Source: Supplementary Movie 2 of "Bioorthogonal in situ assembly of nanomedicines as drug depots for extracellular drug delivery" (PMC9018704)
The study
The authors make pairs of PEG-b-PLA nanoparticles, about 65 nm wide, whose surface groups (cysteine and 2-cyanobenzothiazole, CBT) can react with each other. In the test pair (D-NP/C-NP) the cysteine is masked by an acid-sensitive cap; in the control pair (S-NP/C-NP) the cap is acid-insensitive. They ask how each pair behaves in mouse tumours.

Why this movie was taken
It shows the control pair, S-NP/C-NP; Supplementary Movie 1 shows the test pair. A live, anaesthetised female BALB/c mouse with a GFP-4T1 breast tumour in a dorsal skinfold window chamber was injected intravenously with the particles and imaged by intravital confocal microscopy (20x objective). Green is GFP in the tumour cells; red is Cy5 on both particle types. Single merged panel. The printed clock runs from 0:00:00 to 1:31:00 (h:min:s); its offset from injection is not stated. The white dashed lines are not explained in the text available. No scale bar is visible in the frames supplied.

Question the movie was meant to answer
Where is the control particle signal relative to the green tumour tissue, and does its distribution or appearance change over time?

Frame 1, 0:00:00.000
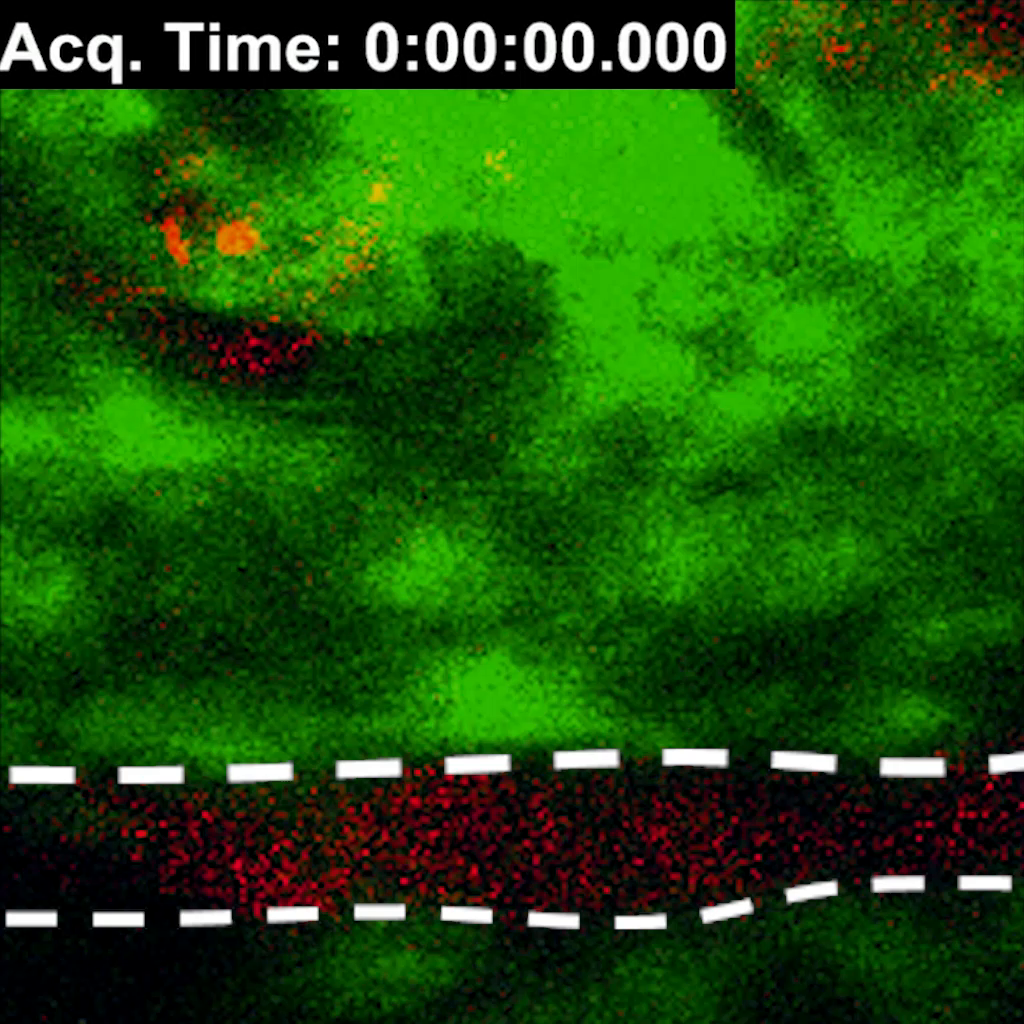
A living 4T1 breast tumour is being perfused while PEG-coated particles circulate in its blood. GFP marks the cancer cells; Cy5 reports both particle types but cannot separate them. Tumour vessels are often leaky and poorly drained, so particles of about 65 nm can seep out, though dense matrix slows their spread and macrophages may engulf them. Tumour tissue is often mildly acidic. In the test pair, acid should unmask cysteine to react with CBT and link particles together; here the cap should hold, so the movie probes how particles distribute without that acid-triggered linking.

At the start, particles already occupy the GFP-poor, dashed channel, which is probably a vessel lumen. Their Cy5 signal there is weak, diffuse and grainy, as expected for particles too small to resolve; the grain is probably photon noise, not individual particles. The GFP-rich tissue bordering the channel holds almost no Cy5, so little has crossed detectably there. Farther into the tumour, Cy5 lies in a second GFP-poor gap, perhaps another vessel, and in compact bright patches overlapping GFP. Those patches could be earlier leakage, uptake by phagocytes or autofluorescence; with the time since injection unknown, one frame cannot decide.

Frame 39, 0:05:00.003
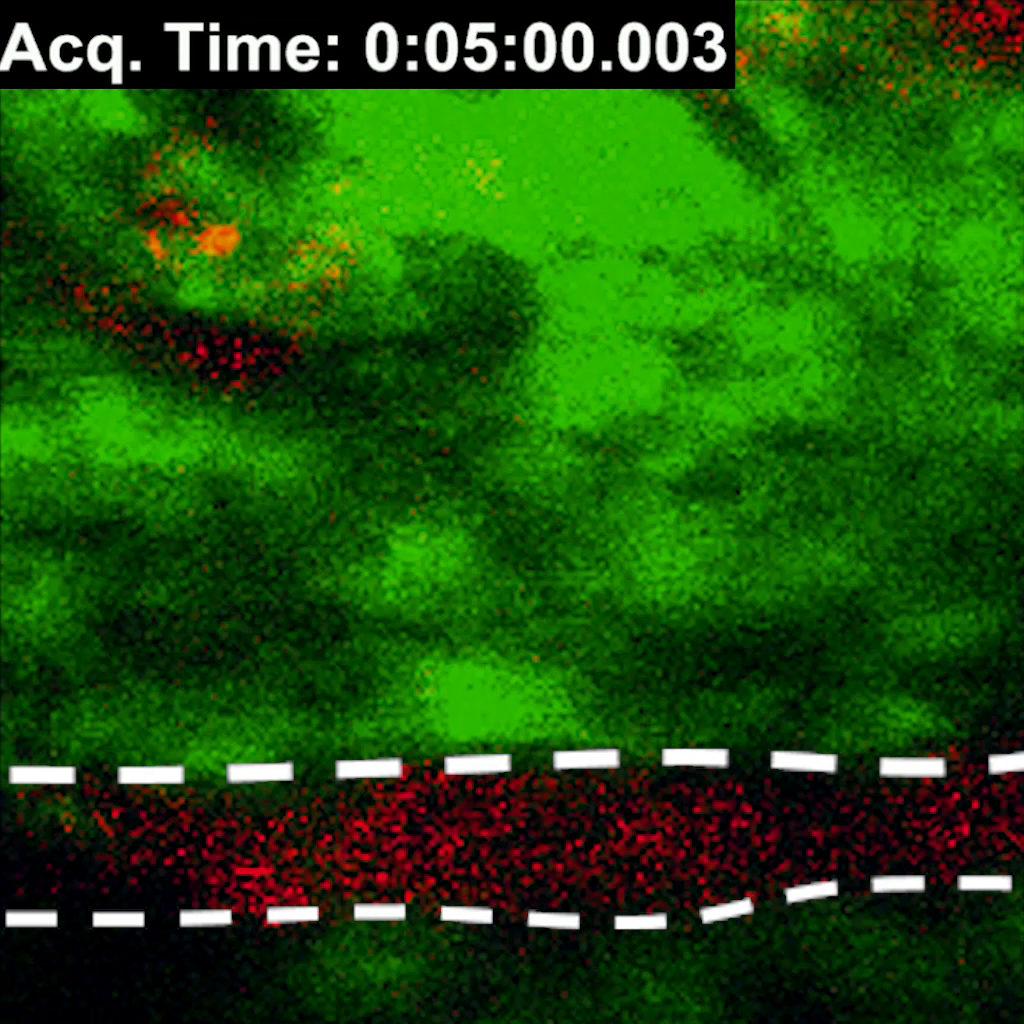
The particles stay mostly where they were, with no clear leakage into the tumour over these five minutes. Cy5 still fills the dashed channel, perhaps slightly more densely, and stops near its edges, while the adjoining GFP-rich tissue gains no sustained signal. Flowing blood would replace a vessel's contents within seconds, so a lasting signal there would mean a fairly stable blood level, as expected for PEG-coated particles that circulate for hours. The channel's persistently dim end probably lies partly out of focus.

Deeper in, the compact Cy5 patches persist and shift together with the neighbouring GFP tissue, so they are held in the tissue rather than carried by blood. That fits particles trapped in matrix or engulfed by cells, though autofluorescence remains possible. One elongated patch shrinks while Cy5 beside it becomes clearer; because the tissue itself drifts, a small change in focal plane could explain this, as well as the stronger Cy5 at the far tumour edge, without new accumulation.

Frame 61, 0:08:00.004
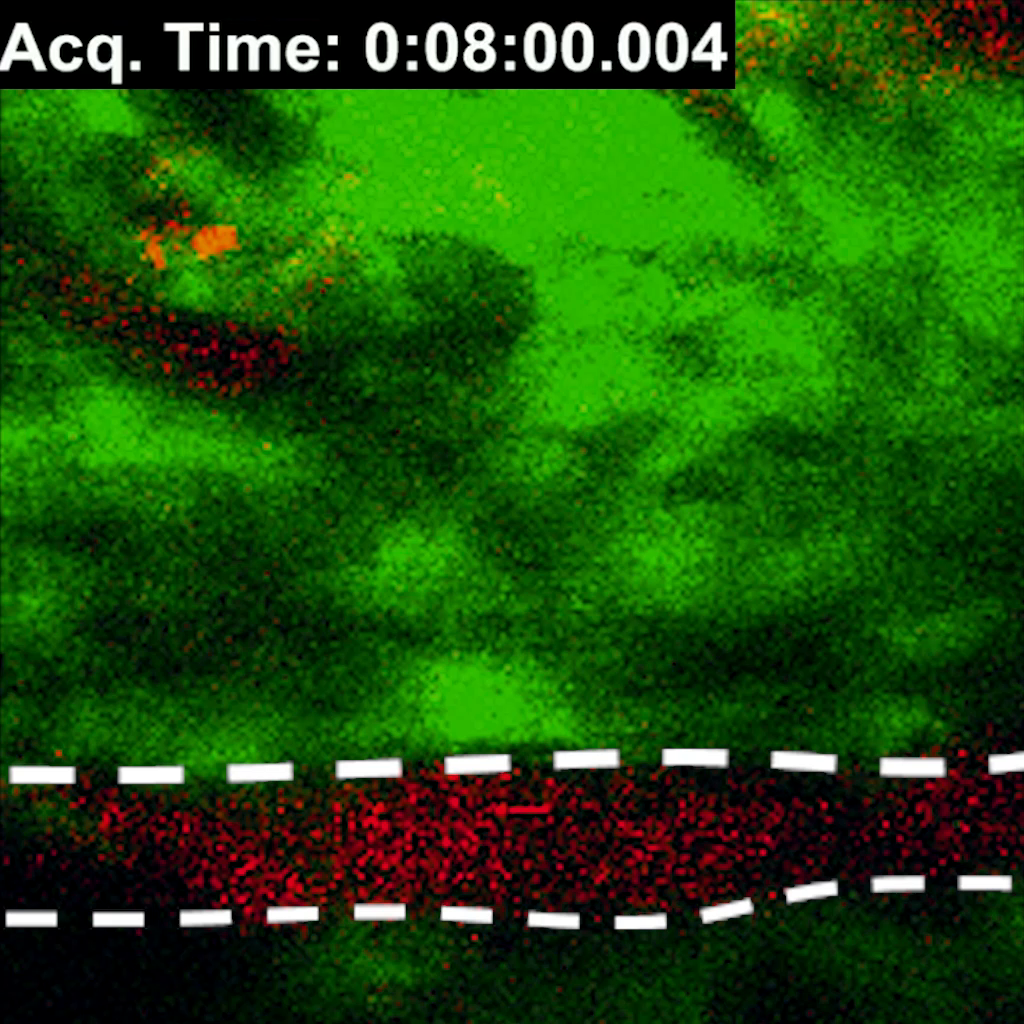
The particles are still mainly held in the dashed channel, with no sustained Cy5 crossing into the bordering tumour. Cy5 looks slightly denser along the channel's middle, but this is too small a change to separate a rising blood level from focus or noise.

A short, very thin bright streak inside the channel is replaced by another farther along and nearer the tumour-side edge. A bright object carried by blood past the scanning beam would be drawn out this way, so these are probably separate passing objects, perhaps blood cells carrying particles or small particle clusters. If so, they strengthen the vessel reading; a detector spike remains possible. The streak's apparent persistence on the clock probably reflects repeated images, not an object stuck to the wall.

Deeper in, the compact Cy5 patches stay put. One sharpens while neighbouring overlap with GFP fades, which fits slight tissue movement through focus better than new uptake.

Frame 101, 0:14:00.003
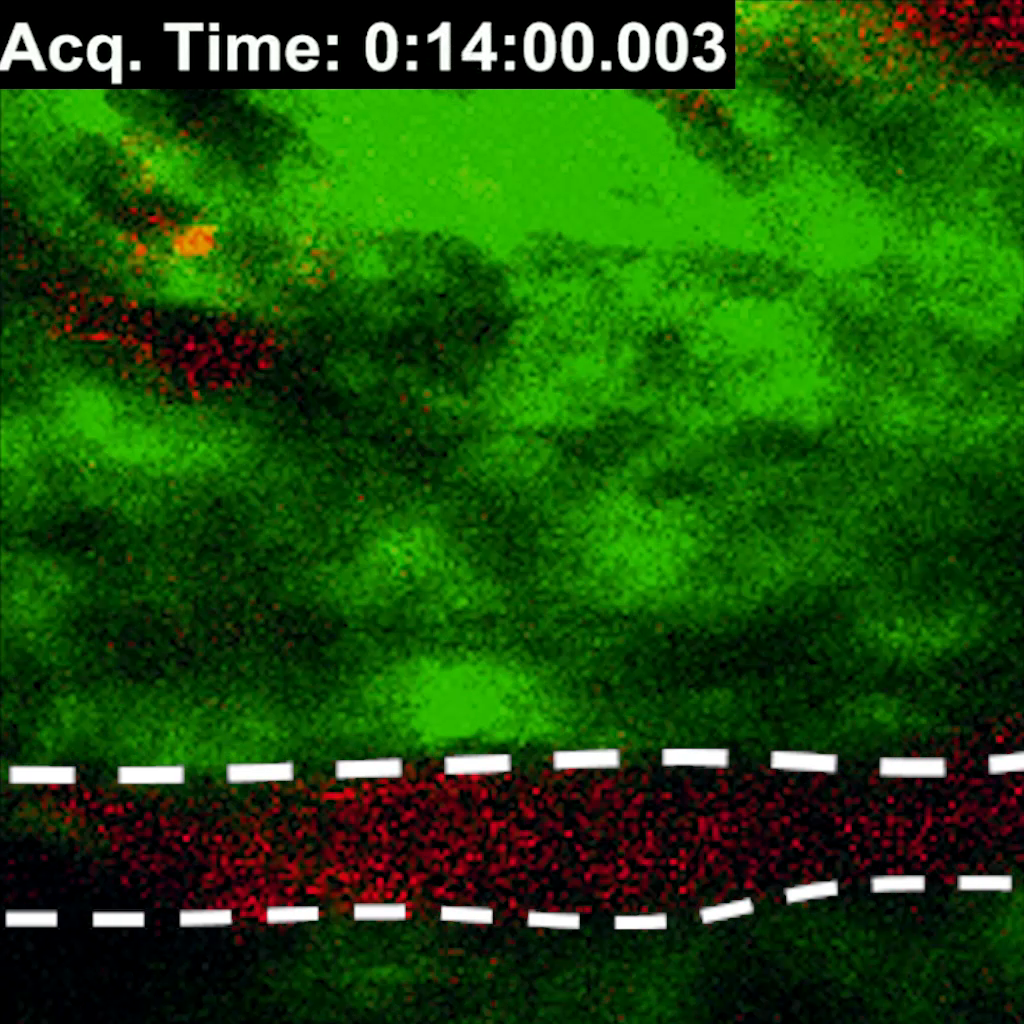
The particles remain largely confined to the dashed channel, and its Cy5 is now spread somewhat more evenly along the length without a lasting rise in the adjoining tumour. A stable blood pool with very little detectable leakage would look like this, although slow escape below the detection limit cannot be excluded.

The deeper GFP-poor gap now looks more like a second perfused vessel. A thin Cy5 streak crosses it around 12 minutes and is gone by 14, while another appears in the main channel near its tumour-side edge. Such streaks again fit bright objects passing in blood, and finding them in both Cy5-filled spaces makes a shared circulation likelier, though not certain.

The brightest compact patch persists and moves with the surrounding GFP tissue, so its signal is still tissue-bound. Its neighbour fades, and a small spot near the deeper gap appears only briefly. Since the deeper tumour shifts more than the channel border, tissue deformation through the focal plane explains these changes better than particle clearance or fresh uptake.

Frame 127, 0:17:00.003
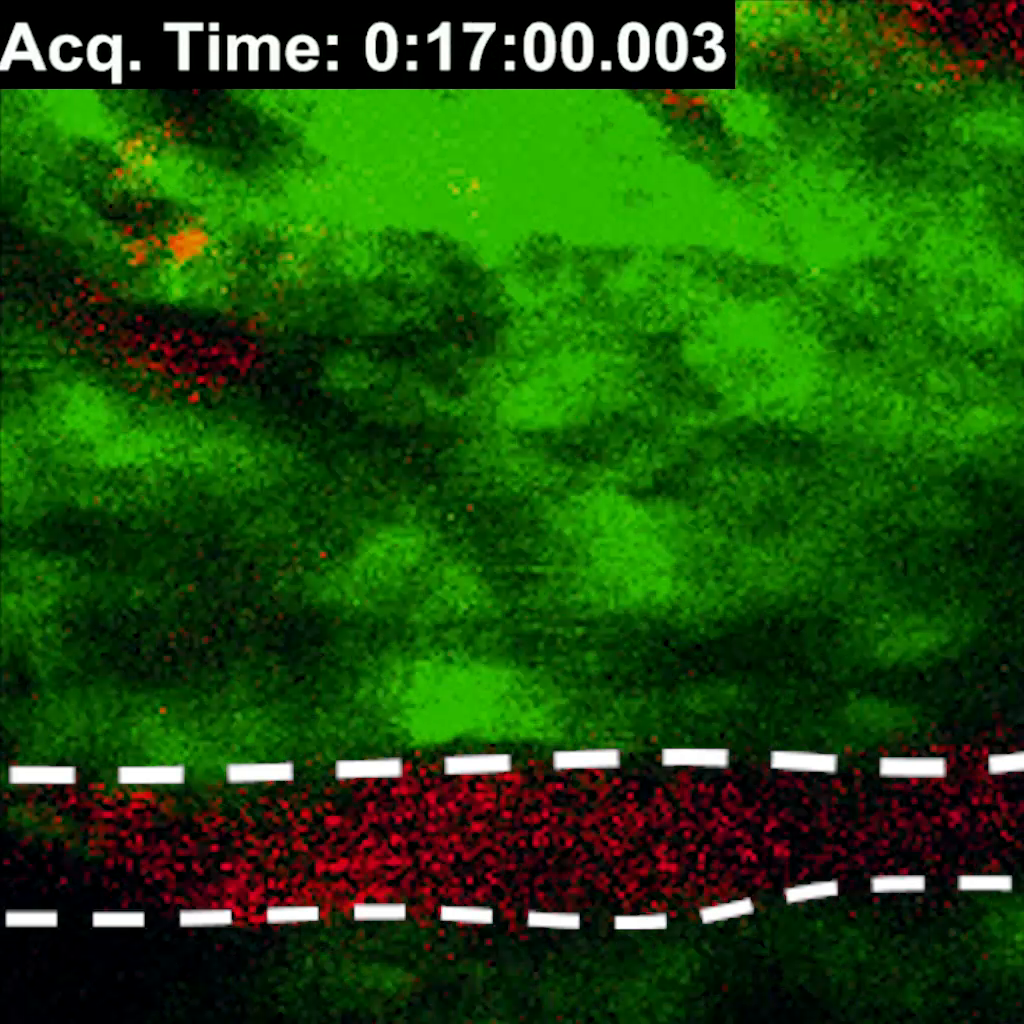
The vessel still appears to retain most of the particles: Cy5 in the dashed channel dips to its lowest of this stretch around 16 minutes, then is about 40% denser by 17, yet the bordering GFP-rich tissue shows no matching rise. A higher blood particle level should brighten both perfused spaces, but the deeper gap gains little, so a change in focus or in flow local to this vessel is more likely. The tumour's sideways slide cannot be the special cause, because the tissue has been creeping along the vessel's length at a similar rate since the start. The earlier bright streak is gone by 16 minutes, consistent with a passing object.

In the deeper tumour, the brightest compact patch becomes smaller while Cy5 beside it sharpens, and a few specks grow clearer within the densest GFP region, where a faint trace was already present. These specks could be particles held in matrix or inside cells, but tissue moving through focus explains them without new leakage.

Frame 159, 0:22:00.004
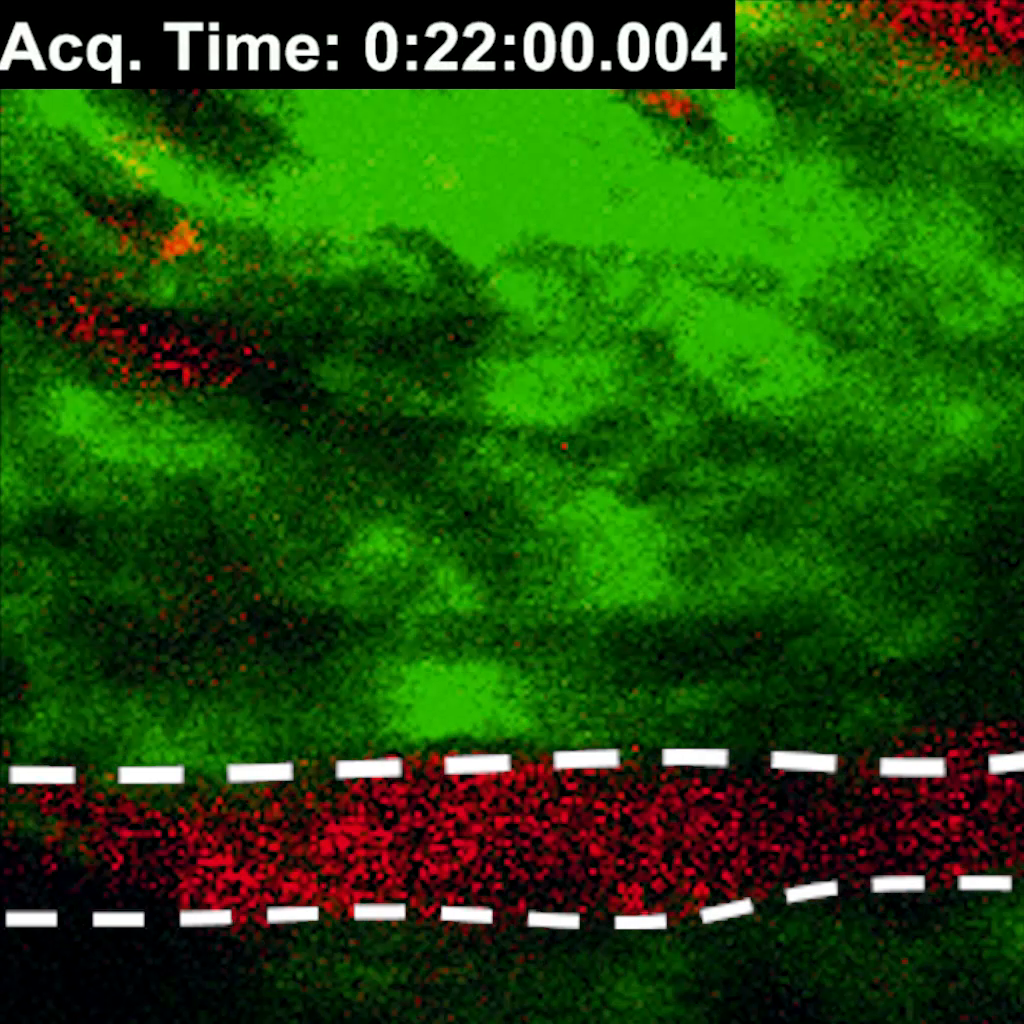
The vessel still holds most of the particles, and its Cy5 climbs by a further third from 17 to 22 minutes, to nearly twice the level seen at 16. It builds along the mid-channel first, then nearer the dimmer end and outer border. The deeper gap's Cy5 also extends farther along its length, and the far tumour edge brightens, so a focus-only reading of the 17-minute rise is less secure. A higher blood particle level could brighten several perfused spaces together. But after a single injection, PEG-coated particles usually mix through the blood within minutes and then decline, and the GFP tissue is sliding and losing its pattern slowly, so focus probably still contributes.

The GFP-rich cells beside the channel show no matching gain. In a dim GFP pocket nearby, however, sparse Cy5 roughly doubles, from a barely detectable start. This could be slight leakage, an out-of-focus vessel entering the section, or particles collecting in a phagocyte. The compact patch persists with its tissue, smaller but not dispersing, which still argues against free, flowing particles.

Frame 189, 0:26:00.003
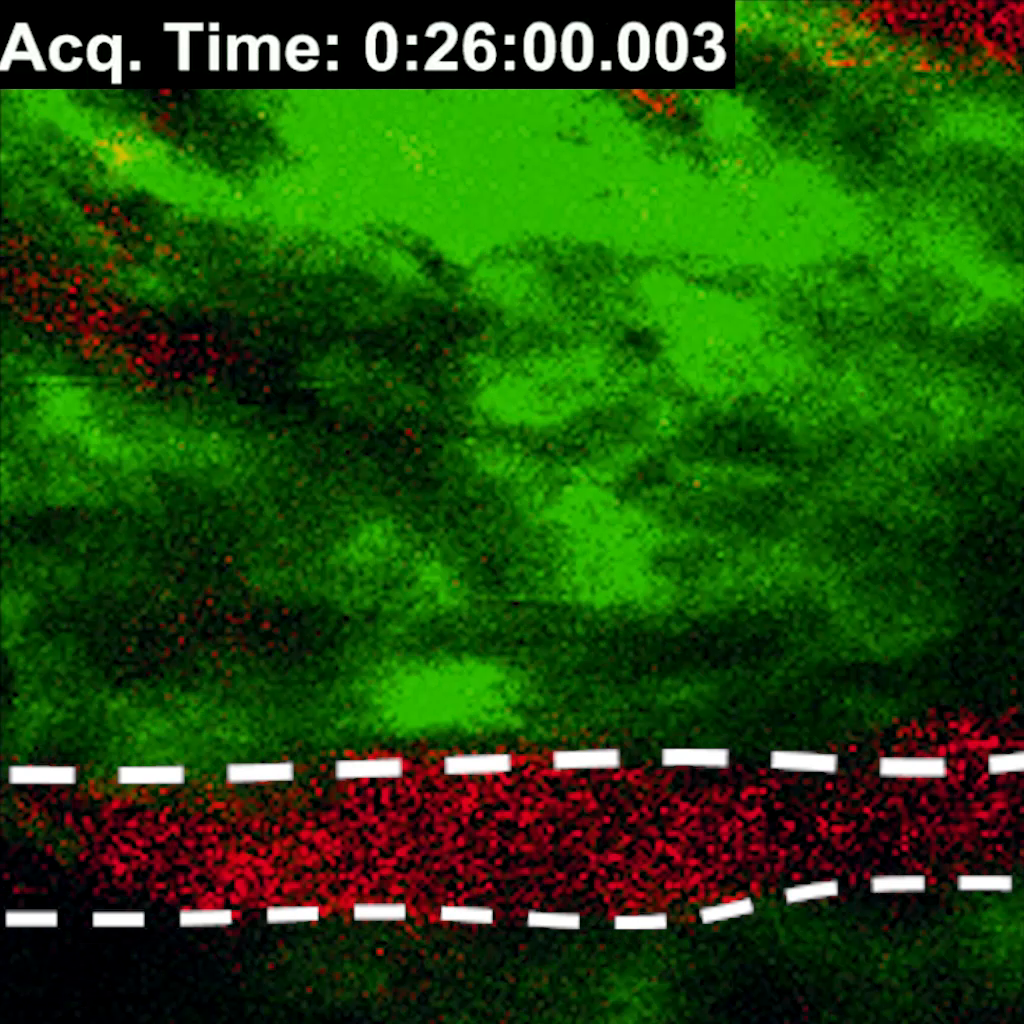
The vessel still holds most of the particles, and its Cy5 becomes more even, filling in toward one end of the dashed channel. The main change is at its formerly dimmer end, where Cy5 now extends past the tumour-side dashes by roughly a tenth of the vessel's width, over an area about 60% larger than at 22 minutes. The GFP cells have moved mostly along the vessel and hardly away from it, so simple outward movement of the whole tissue does not account for the fringe. An oblique stretch of vessel sliding into view, a wider level of the vessel coming into focus, or particles just outside the wall would all fit. No Cy5 gradient reaches into the adjoining cells.

The brightest compact patch, steady until about 24 minutes, then gives way to a few faint streaks and scattered specks. Matrix-bound particles would not normally clear that fast, so the tissue more likely carried the patch out of focus; a particle-laden phagocyte moving away is possible, and calling the patch tissue-bound is now less secure.

In the nearby dim GFP pocket, sparse Cy5 increases slightly, which keeps slow local leakage open.

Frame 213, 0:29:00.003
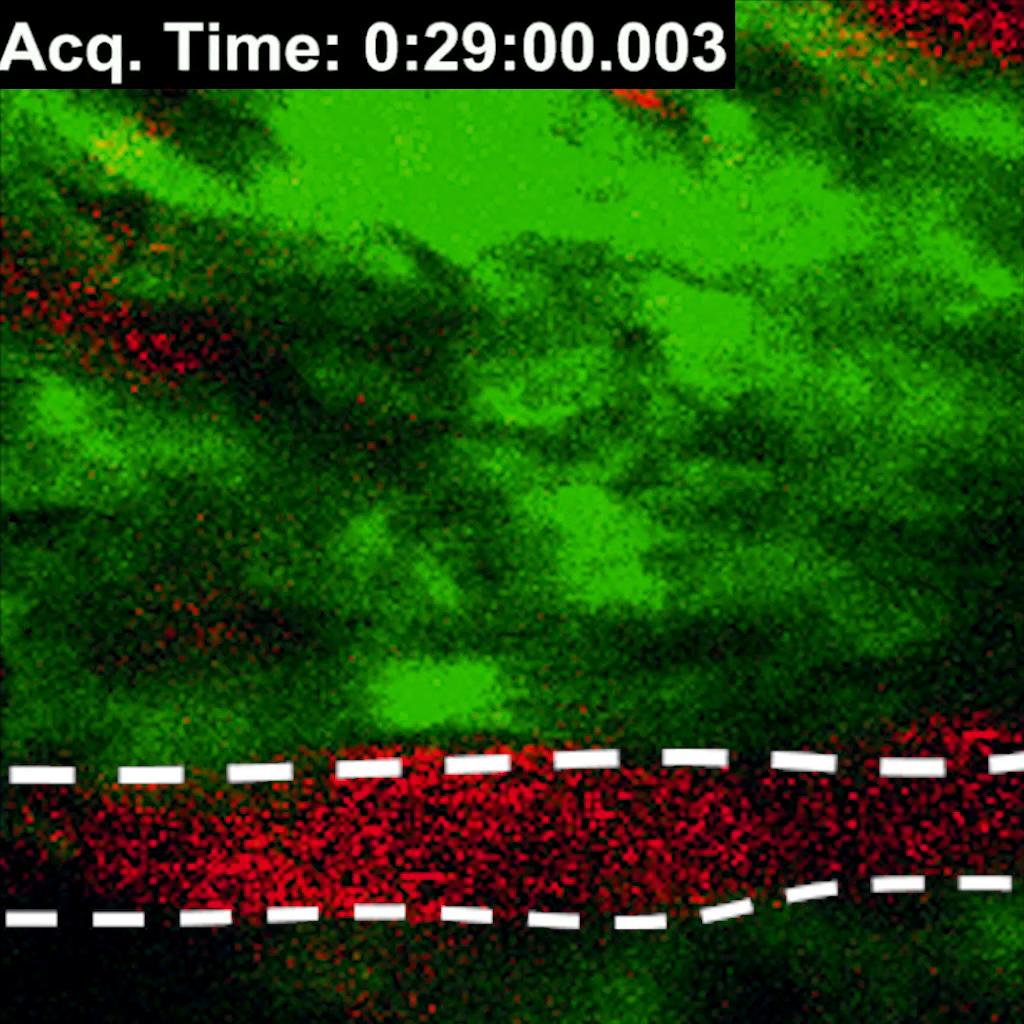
The vessel still holds most of the particles at an unchanged overall level, while the Cy5 just outside its outline increases. The fringe past the middle of the tumour-side dashes becomes denser and about a fifth larger. The neighbouring GFP cells slide along the vessel but barely away from it, so their movement does not show that the wall moved outward. A wall entering focus or particles gathering beside it both remain possible; no fading gradient is visible among those cells. Only one new view of the tissue separates 26 from 29 minutes, so the change cannot be called sudden or gradual.

Short bright streaks appear near the channel's outer border and in the fringe at its dimmer end. They fit objects carried by blood, and the second suggests that this part of the fringe is still inside the vessel, although a detector spike is possible.

Across the outer border, Cy5 in dim GFP tissue about doubles, and the dim GFP pocket gains a little too. Slight leakage would do this, though an out-of-focus vessel edge would look similar. The deeper gap's Cy5 turns patchier without clearly growing, which argues against a general rise in blood particles.

